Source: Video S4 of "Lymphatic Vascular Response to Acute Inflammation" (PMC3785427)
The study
The authors induce an acute skin hypersensitivity reaction in wild-type C57B/6 mice with oxazolone (sensitization, then challenge on the skin) and follow lymphatic endothelial cells, lymphatic function and tissue growth factors over the next week.

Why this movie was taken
For imaging, oxazolone was put on the right thigh and the left side was left untreated. This movie is the contralateral, untreated side of a treated mouse, day 3 after challenge (day taken from the matching figure; the caption is the same for all four videos). The mouse is anaesthetised with isoflurane; the near-infrared dye ICG was injected into the skin at the base of the tail. Green is pseudo-colour for ICG fluorescence, so it shows where dye-carrying lymph is. Single panel; labels mark the head direction and inguinal lymph node (LN). The vessel studied runs from the inguinal to the axillary lymph node. Exposure 200 ms; printed clock 0 to 55.97 s, about 0.28 s per frame. Scale bar labelled "cm".

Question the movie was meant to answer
How does dye-filled lymph move along the vessel on the untreated side, and in which direction?

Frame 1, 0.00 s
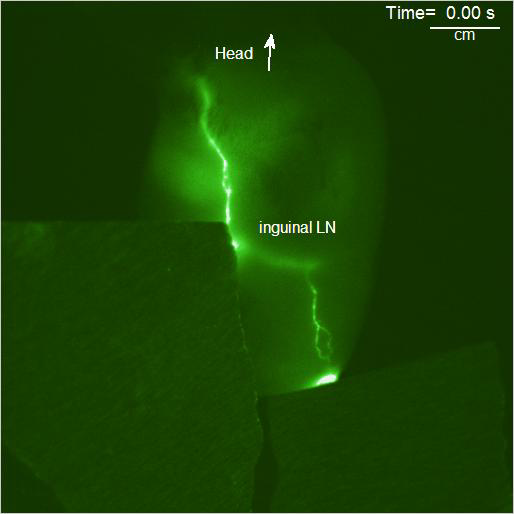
The lymphatic collectors of the untreated flank are already carrying ICG from the tail-base skin toward the axilla. In skin, interstitial fluid enters blind-ended initial lymphatics, and ICG, which binds albumin and other proteins, travels with it. The collectors beyond are known to be chains of lymphangions, short segments bounded by one-way valves. Their muscle coat contracts rhythmically, pushing lymph onward while the valves oppose backflow.

Here, fine afferent vessels leave the intense dye depot near the tail base, split and rejoin, then continue into a blurred stretch that probably lies deeper, reaching a bright focus at the edge of an opaque cover. The inguinal node itself is probably mostly hidden beneath that cover: where it lies uncovered in another recording of this study, it is a large, saturated oval. The focus, called the probable node below, may be only its exposed rim. From there the inguinal-to-axillary collector runs headward, sharp and unevenly bright at first, then diffuse near the axilla, where overlying tissue probably scatters its light. The uneven brightness could mark lymphangions at different filling stages, though depth and vessel calibre also affect it.

The continuous dye column shows that the route is open and loaded, but one frame cannot reveal direction or pumping. The movie will test whether discrete packets travel headward, and how regularly. Oxazolone was applied to the other thigh, so this side serves as an internal comparison, although systemic effects and isoflurane, reported to inhibit lymphatic contraction in mice (cited in PMC13568506), may still influence it.

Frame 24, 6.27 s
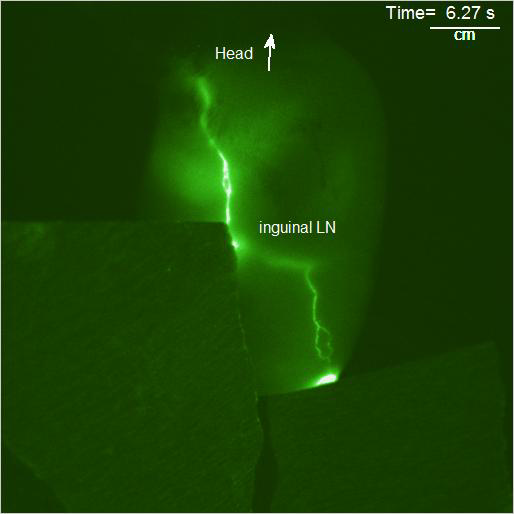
The collector now behaves as a chain of pumps that do not all beat together. The movie opens during a stroke of the split segment headward of the probable node: within the first second its channels shrink to beads of ICG while the oblique stretch ahead brightens. The stem below it empties about a second later. The oblique and curved stretches then hold this lymph while the split segment begins to refill.

From about 3.7 s the oblique stretch empties, the curved stretch follows by about 5 s, and the axillary end flares at 4.9 s before dimming in turn. This contraction wave covers about a centimetre in roughly 2 s and carries lymph headward to the axilla. It starts while the split segment is still filling, so the downstream lymphangions probably have a pacemaker of their own. By 6.27 s the split segment's two channels are brightly outlined again.

Upstream, the afferent vessel's faint junction with the blurred stretch becomes continuous over the first 3 s or so, so fresh lymph is probably entering there as well.

Because brightness shifts within fixed anatomy, depth alone cannot explain the earlier unevenness. Muscle contraction is inferred, since wall movement is not resolved. The brief smears at about 0.5, 2.7 and 4.6 s are probably breaths.

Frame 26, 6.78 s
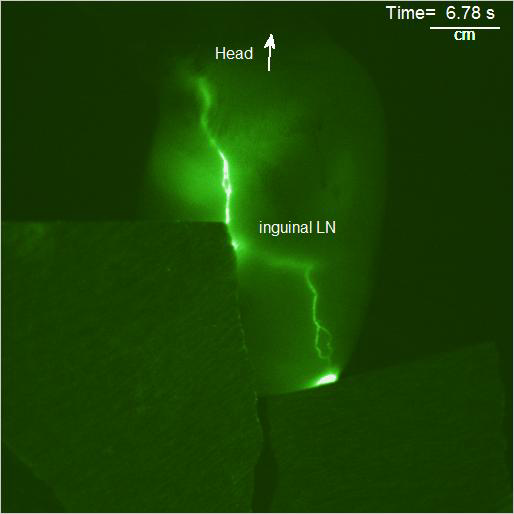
The mouse takes what is probably a breath, and the lymph itself hardly moves. At about 6.5 s the collector beside the chest wall smears sideways, and by 6.78 s it is sharp again with almost the same dye pattern. The displacement is greatest along the flank toward the axilla and nearly absent in the afferent vessels near the tail base, as expected if the rib cage lifts the skin and its lymphatics together. Motion during the exposure spreads the dye's light, so the brief widening and fading there is not a lymphangion dilating or emptying.

The split segment headward of the probable node stays loaded, while the oblique and curved stretches nearer the axilla remain comparatively dim. That state outlasts the breath, so respiration alone does not explain it. In other studies, breathing movements can help propel lymph by compressing vessels, but this one produces no clear net advance here. The loaded segment has probably not yet ejected its contents.

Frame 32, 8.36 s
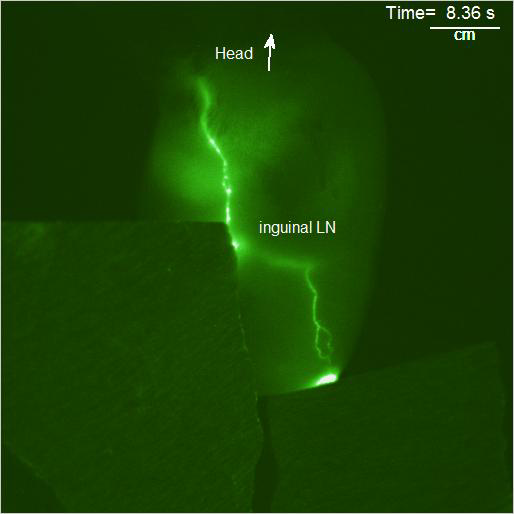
The loaded lymphangions headward of the probable node now eject their lymph, and the next stretch receives it. From about 7.05 s the split segment thins, and by about 7.3–7.6 s the previously dim oblique stretch fills with ICG. By 8.36 s the split segment is reduced to a string of beads, the oblique stretch is itself fading at its near end, and the curved stretch toward the axilla is somewhat brighter. Loss behind and gain ahead, in sequence, show a packet moving headward a few millimetres in roughly a second.

The collector stays in place and sharp throughout, so this transfer needs no breath; a muscle contraction wave is the likeliest driver. The node end shows no matching surge, consistent with closed valves preventing backflow. The remaining beads are probably lymph trapped in valve sinuses or unevenly contracted segments. The afferent vessels barely change, so inflow does not visibly pulse with this ejection.

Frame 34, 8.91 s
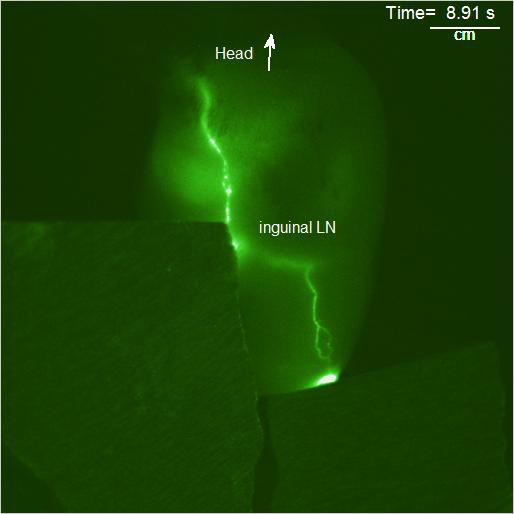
The mouse probably takes another breath, about 2.1 s after the previous one, while the last part of the stroke runs its course. At 8.63 s the flank and axillary parts of the vessel smear sideways, whereas the node end moves little and the afferent vessels stay sharp. By 8.91 s the vessel is back in place, so the momentary broadening is motion blur, not lymphangions filling.

The same beads remain in the split segment and the near end of the oblique stretch is still dim. Meanwhile the stem between the probable node and the split segment has begun to thin, more than a second after the split segment did, and the curved stretch gains a little. The contraction may have spread from the lower junction of the split segment down the stem as well as headward, or the stem may be draining into the relaxing segment ahead; brightness cannot separate these.

The earlier breath came with the split segment loaded and this one with it largely emptied; neither abruptly moved lymph in either direction. That strengthens the case that the intervening ejection was driven by lymphatic muscle. The split segment has not yet begun an obvious refill.

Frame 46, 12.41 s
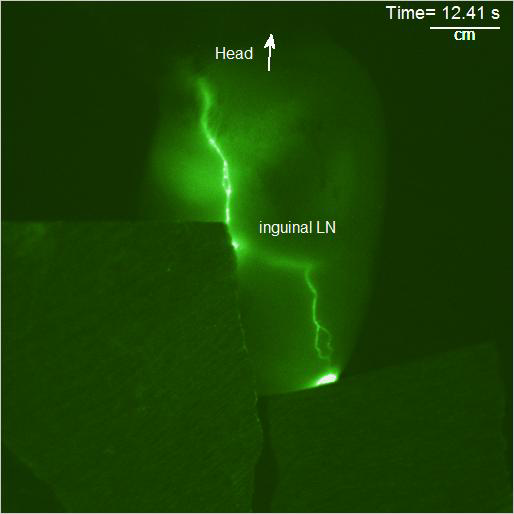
The split segment headward of the probable node is in its filling phase, recharging slowly for another stroke. The stem below it goes on emptying until about 10.5 s, while the beads left in the split segment begin to merge by about 10–11 s. This order suggests that the relaxing segment first takes lymph from the stem. The stem then refills from the node side, and by 12.41 s lymph outlines both channels again above a nearly continuous column; the split segment is roughly half recharged. The near end of the oblique stretch also regains some lymph, while its far half and the curved stretch stay filled and change little, holding the last packet.

Refilling has taken more than 3 s and is unfinished, against roughly 1 s for the ejection. That asymmetry fits relaxed lymphangions filling passively through open inlet valves, then contracting quickly. No moving front is visible, so this refill does not itself prove direction. The afferent vessels remain steadily filled, perhaps supplying lymph continuously while the collector downstream pumps intermittently.

The return toward a loaded state supports a repeating cycle, though the next ejection has not yet begun.

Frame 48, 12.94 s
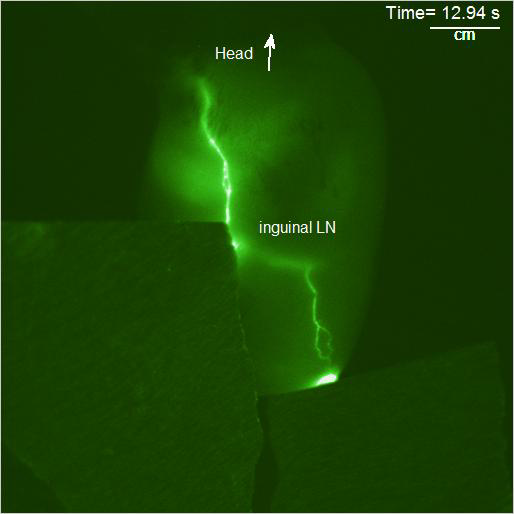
The split segment goes on filling through what is probably another breath, and it has not yet ejected. At 12.67 s the collector smears sideways along the flank and toward the axilla while the afferent vessels near the tail base hold still. By 12.94 s the collector is back in place. The diffuse glow of the flank beside it brightens and falls back with the same movement, so it reports shifting tissue rather than lymph leaking or arriving.

After the breath, lymph forms a slightly fuller column below the split segment and in the oblique stretch. This continues the slow refill, although the gain is small and some could come from the vessel settling at a slightly different position. No stretch empties into the next.

This breath comes about 4 s after the last one noted, roughly two of the earlier 2.1 s intervals. Breathing therefore probably runs faster than the filling–ejection cycle, and a loaded segment has again passed through a breath without discharging, which further suggests that breathing does not trigger the stroke.

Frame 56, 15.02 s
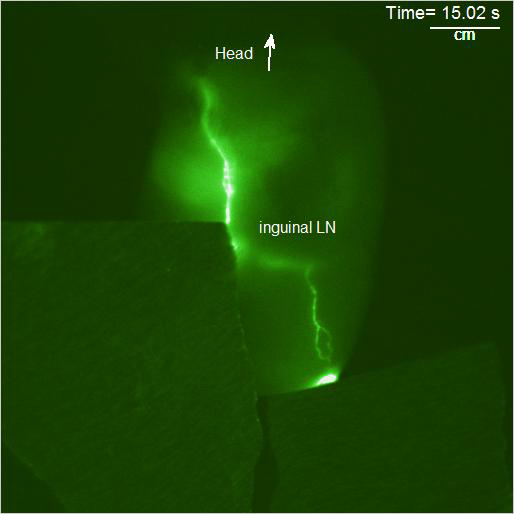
The split segment headward of the probable node is now well loaded with lymph, and the feeding side begins to show a pulse of its own. Through about 14.7 s ICG fills the segment's two channels slightly more, while the oblique stretch keeps its column, so no ejection has occurred.

Upstream, the afferent vessel becomes thinner and more beaded near its junction with the blurred stretch, and by about 14.7–15 s the brightest part of that stretch lies nearer the node. Loss behind and gain ahead fit a small packet moving nodeward, probably driven by afferent lymphangion contraction. This qualifies my earlier suggestion that the afferents supply lymph steadily: inflow may also be intermittent.

At 15.02 s the split segment looks brighter and the oblique and curved stretches dimmer. The flank's glow rises at the same moment, about 2.3 s after the last breath, so chest movement probably accounts for part of this. Whether the oblique stretch has truly emptied headward depends on whether its dimness outlasts the breath.

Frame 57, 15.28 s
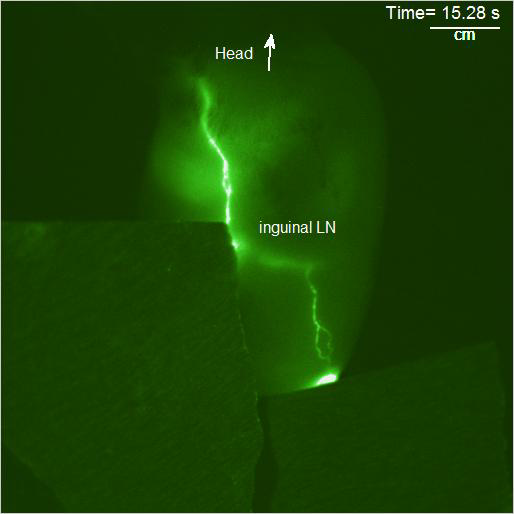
The oblique stretch still holds its lymph, so its dimness at 15.02 s was mostly breathing movement, not emptying. With the flank settled, ICG forms a sharp, bright column from the split segment through the oblique stretch. The near end of the oblique stretch is now clearly fuller than it was just before the breath, while the lower part of the split segment is slightly dimmer. Gain ahead with the first small loss behind suggests that the split segment is starting its next stroke, about 8 s after the last, though a rise this small needs the following frames to confirm it. The split segment's apparent extra brightness during the breath was not a real gain in filling.

This breath falls about 2.3 s after the last, near the earlier 2.1 s interval. The stroke starts soon after it, but the breath at 12.67 s passed with no stroke, so one coincidence does not show that breathing sets it off.

Upstream, the blurred stretch loses a little of its concentrated glow while the probable node's focus sharpens. The afferent packet may be continuing nodeward, but settling tissue could contribute. The afferent vessel itself remains thin and beaded.

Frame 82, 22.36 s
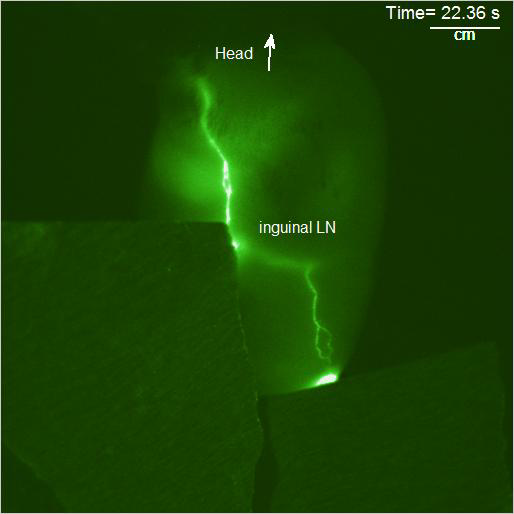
The collector completes a second whole stroke that runs its full length, then recharges from the node side. The split segment empties from about 15.5 s, the oblique stretch by about 16.2 s and the curved stretch by about 17 s, while the axillary end flares at 16.6 s and fades after 17.5 s. The emptying travels headward over about 1.5 cm in roughly 2 s. The packet ejected at 7 s had stayed in the oblique and curved stretches until now, so this wave sweeps old and new lymph on together.

From about 18 s ICG rejoins the beads; the split segment is brightly loaded by 21.3–22.36 s, while the oblique stretch lags, only partly filled, and the curved stretch stays dim. This order suggests headward refilling, with no backward surge to indicate valve leak.

The two split-segment ejections are about 8 s apart, roughly seven per minute if regular. Because breaths come about every 2 s, any stroke must begin close to one, so that closeness is weak evidence for a trigger; several breaths between these strokes passed without an ejection.

The afferent vessel, beaded at 15.28 s, becomes smooth and continuous, probably refilling after its own small pulse.

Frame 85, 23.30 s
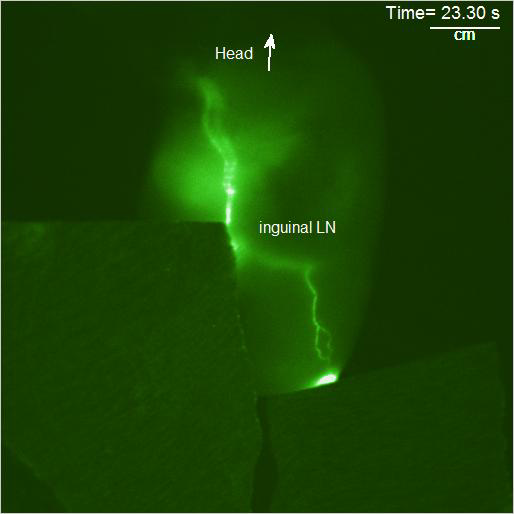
The split segment appears to begin its third stroke just before a breath blurs the view. Between 22.36 and 22.89 s, while the collector is still sharp, the oblique stretch that had lagged in refilling gains a brighter, more continuous ICG column. At the same time, the upper channels of the split segment narrow slightly. This fits lymph starting to cross headward into the next lymphangions, although the loss behind is small and late passive filling could look similar.

By 23.30 s the flank and axillary parts smear sideways and the surrounding tissue glow rises, while the afferent vessels hold still, so this is probably a breath. The broad, dim collector therefore cannot be read as dilation or emptying. Because the transfer seems to start before visible chest movement, this breath probably did not start it; intrinsic lymphatic pacemaking is likelier. A beaded split segment once the vessel settles would confirm ejection, roughly 7–8 s after the last.

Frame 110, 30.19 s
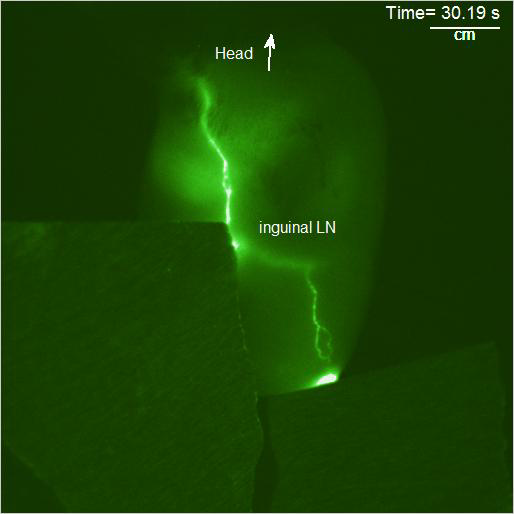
The split segment's third ejection is confirmed, and the collector recharges and starts the next one. By 24.38 s, after the breath, only beads remain in the split segment and the near end of the oblique stretch is dim, while the curved stretch toward the axilla is full. That stretch fades by about 26 s as the axillary end flares: again a headward sequence with no backward surge, completed more slowly than the second stroke.

ICG outlines both channels and re-enters the oblique stretch by 26.52 s. The split segment is fullest at about 29.3 s, having passed the probable breath at 29.10 s still loaded. By 29.9–30.19 s its lower part is thinning while lymph gathers in the oblique stretch, so the fourth stroke is under way. Ejections begin near 7, 15.5, 22.7 and 29.9 s, fitting a 7–9 s pacemaker rhythm.

The afferent vessel, still smooth at 26.52 s, is beaded by about 28–29 s and remains so, probably after its own contraction. Its previous beading began near 14–15 s, so it probably pumps more slowly than the collector and on its own rhythm.

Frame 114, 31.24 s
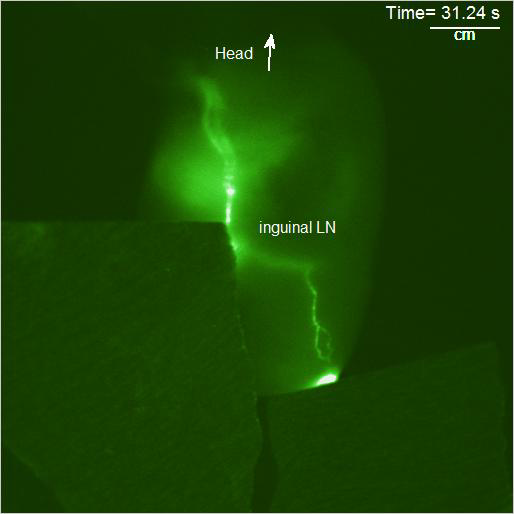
The split segment carries its fourth stroke through between two breaths. From 30.19 s to about 31.0 s, while the collector is sharp, its channels thin from the lower junction headward and break into beads. By 30.7–31.0 s the brightest ICG in the oblique stretch has shifted from its near end to its middle and far part, so lymph is passing headward into the next lymphangions. The stem above the probable node still holds a column; it has not yet emptied.

The stroke began about 0.8 s after the 29.10 s breath and was nearly complete before the probable breath that smears the flank and axillary parts at 31.24 s. Its interval from the third stroke, about 7.3 s, keeps the rhythm regular, while its delay after a breath differs from stroke to stroke. That favours a pacemaker in the lymphatic muscle over a breathing trigger.

At 31.24 s the broad, pale collector and raised flank glow reflect tissue movement, not filling or leakage. The afferent vessel stays beaded, showing no pulse with this stroke, in line with its separate rhythm.

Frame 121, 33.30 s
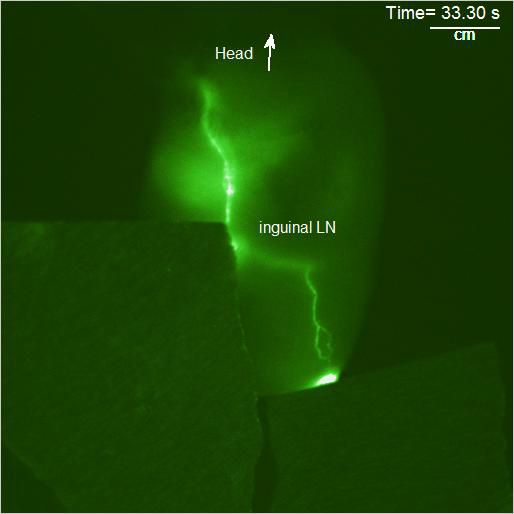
The split segment has emptied as fully in this fourth stroke as in earlier ones, but the lymphangions ahead do not pass the packet on. When the breath clears at 31.50 s only beads and thin channels remain in the split segment, while ICG fills the far oblique stretch and continues into the curved stretch. Both then hold it for the next 1.5 s, as they did after the stroke at 7 s. In the second and third strokes the downstream stretches emptied in sequence with the split segment, so the two parts of the collector contract together in some cycles and not in others.

The stem above the probable node empties from about 31.5 s, later than the split segment, as after the earlier strokes. From about 32.1 to 33.0 s lymph outlines the two channels again.

At 33.30 s the raised flank glow and softened axillary part mark another probable breath, 2.1 s after the last, so the apparent dimming there is not evidence of emptying.

The afferent vessel, beaded at 31.24 s, is smoother and more continuous by 33.30 s, probably refilling on its own slower cycle.

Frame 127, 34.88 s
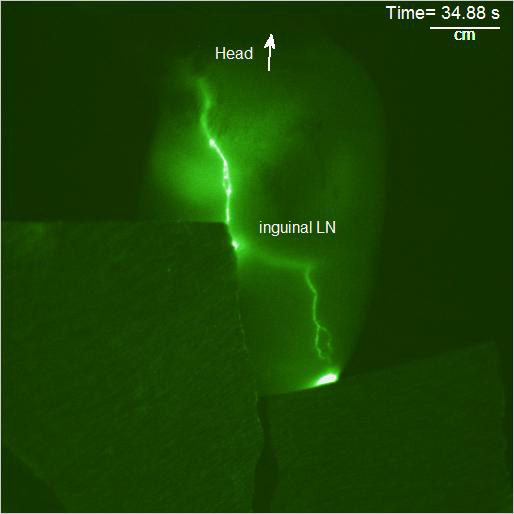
Lymph in the downstream collector now appears to be pushed back toward the node side. Once the breath clears at 33.55 s, the oblique stretch holds a clear column, confirming that its dimness at 33.30 s was movement. Then, with the chest quiet, the axillary end dims from about 33.8 s and the curved stretch begins to dim after 34.4 s, without the axillary flare that accompanied earlier emptyings. Over the same second the oblique stretch becomes brighter than before, especially its near end. Loss nearer the axilla with gain behind fits a contraction wave that starts toward the axilla and travels tailward. In lymphatics elsewhere, contraction waves can run against lymph flow (PMC12148206), but here lymph itself seems to shift back too, perhaps within lymphangions or past a valve that does not seal.

Meanwhile the stem above the probable node and both channels of the split segment refill, about 4–5 s after the fourth stroke began. Some of the oblique stretch's gain could come from that side, although it rises faster than in the quiet refill before 14.5 s. A bright spot persists where the oblique stretch meets the curved one, perhaps lymph in a valve sinus.

The afferent vessel stays smooth and continuous, without a visible pulse.

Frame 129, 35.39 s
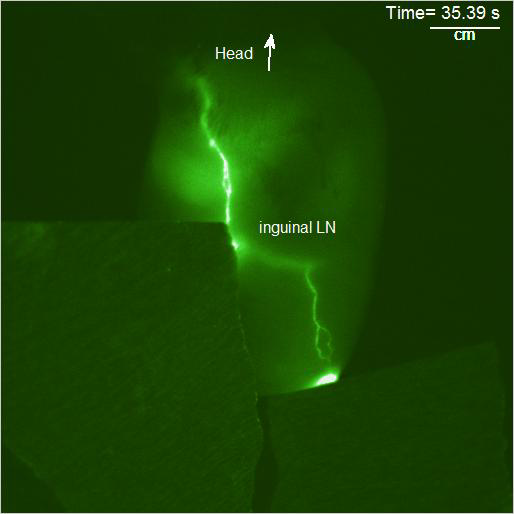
The tailward emptying has now reached the oblique stretch, while the split segment goes on loading. At 35.14 s what is probably another breath smears the flank and axillary parts sideways and raises the tissue glow, while the afferent vessels near the tail base hold still. By 35.39 s the vessel is back in place, so the brief broadening was movement rather than lymphangions dilating.

With the vessel sharp again, the curved stretch is dimmer than before the breath and the headward part of the oblique stretch has lost a good share of its ICG, while its near end stays full. The split segment and the stem above the probable node are both fuller. With no gain in the curved stretch or at the axillary end, onward transfer does not explain this; it continues the sequence from axilla to oblique stretch and fits lymph being shifted back toward the split segment. How much of the split segment's gain is returned lymph, and how much arrives from the node side, cannot be told from brightness.

The breath comes about 1.8 s after the previous one. The split segment again passes a breath without discharging, in line with an intrinsic pacemaker setting its stroke. The afferent vessel remains smooth and continuous.

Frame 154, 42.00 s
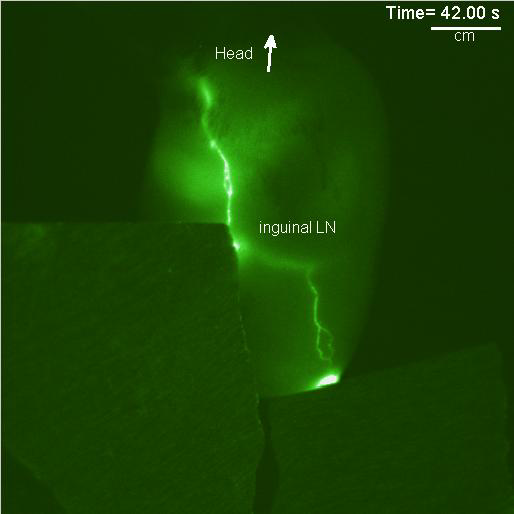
The collector turns back to headward transport: the split segment makes its fifth stroke, and about 3 s later the downstream lymphangions send the packet on. First the far oblique stretch finishes emptying by about 36.5 s while the split segment fills to its maximum at about 36.7–37.2 s. From about 37.5 s the split segment ejects, and by 38.60 s it is reduced to beads while the oblique and curved stretches are full again. The interval from the fourth stroke is about 7.6 s.

The packet then waits in those stretches until about 40.7 s. Between 41 and 42 s the curved stretch empties and the axillary end flares, so lymph does reach the axillary end, but by a separate contraction rather than as a slow tail of the fifth stroke. As the curved stretch dims, the near end of the oblique stretch brightens while its far part loses lymph; this contraction probably began in the lower curved stretch, pushing most lymph headward and perhaps some back. Meanwhile both channels of the split segment are outlined again.

By 42.00 s the afferent vessel is thinner and beaded near its junction. Earlier beading began near 14–15 and 28 s, so its own pump probably cycles about every 13 s.

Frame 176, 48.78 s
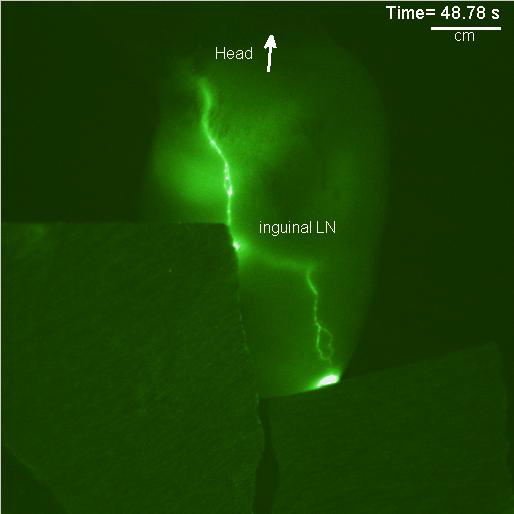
The split segment makes its sixth stroke, roughly 7.5 s after the fifth, so the pacemaker rhythm continues. Before it, the last of the previous packet leaves the axillary end and the oblique stretch dims, finishing by about 43.5–44 s. ICG fills the stem and both channels at 44.03 s, after the probable breath at 43.05 s has passed without visible discharge. By 45.71 s the channels have narrowed to beads and the oblique stretch holds a brighter column. Its near end then fades, while its far half stays filled and the curved stretch brightens through 46.75–47.66 s, so the packet again moves headward, with no backward surge.

The stem empties after the split segment, by about 48 s. By 48.78 s the two channels are faintly outlined again, probably early refilling, although the stem remains thin. The curved stretch is evenly filled rather than brightest at its axillary end, as at 42.00 s; the downstream lymphangions are again holding the packet, not yet contracting.

In the afferent vessel, the part next to the blurred stretch becomes smooth and bright, while the part nearer the tail base becomes beaded from about 47 s. Lymph has probably shifted nodeward from one afferent lymphangion to the next, so the afferent refills in steps rather than all at once.

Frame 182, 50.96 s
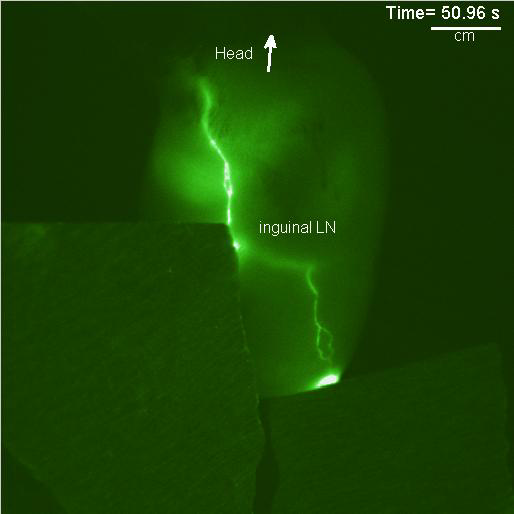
The split segment is recharging for a seventh stroke, and most of the gain comes while the chest is quiet. A probable breath smears the collector at 49.14 s. By 49.49 s the vessel is sharp again, with no sign that the breath discharged it. Over the next 1.5 s ICG thickens the thin stem above the probable node and joins the beads into two well-outlined channels. The oblique stretch also regains a more continuous column.

The stem gains strongly beside the bright node end, and the curved stretch shows no matching loss. This points to lymph entering from the node side rather than falling back from the axilla, although no moving front is visible. The loaded state returns about 5–6 s after the sixth stroke began, so a 7–9 s rhythm would put the next ejection within a few seconds.

In the afferent vessel, the beaded part nearer the tail base becomes more continuous by 50.96 s. It is probably refilling from the depot side after passing lymph nodeward, in line with stepwise transport.

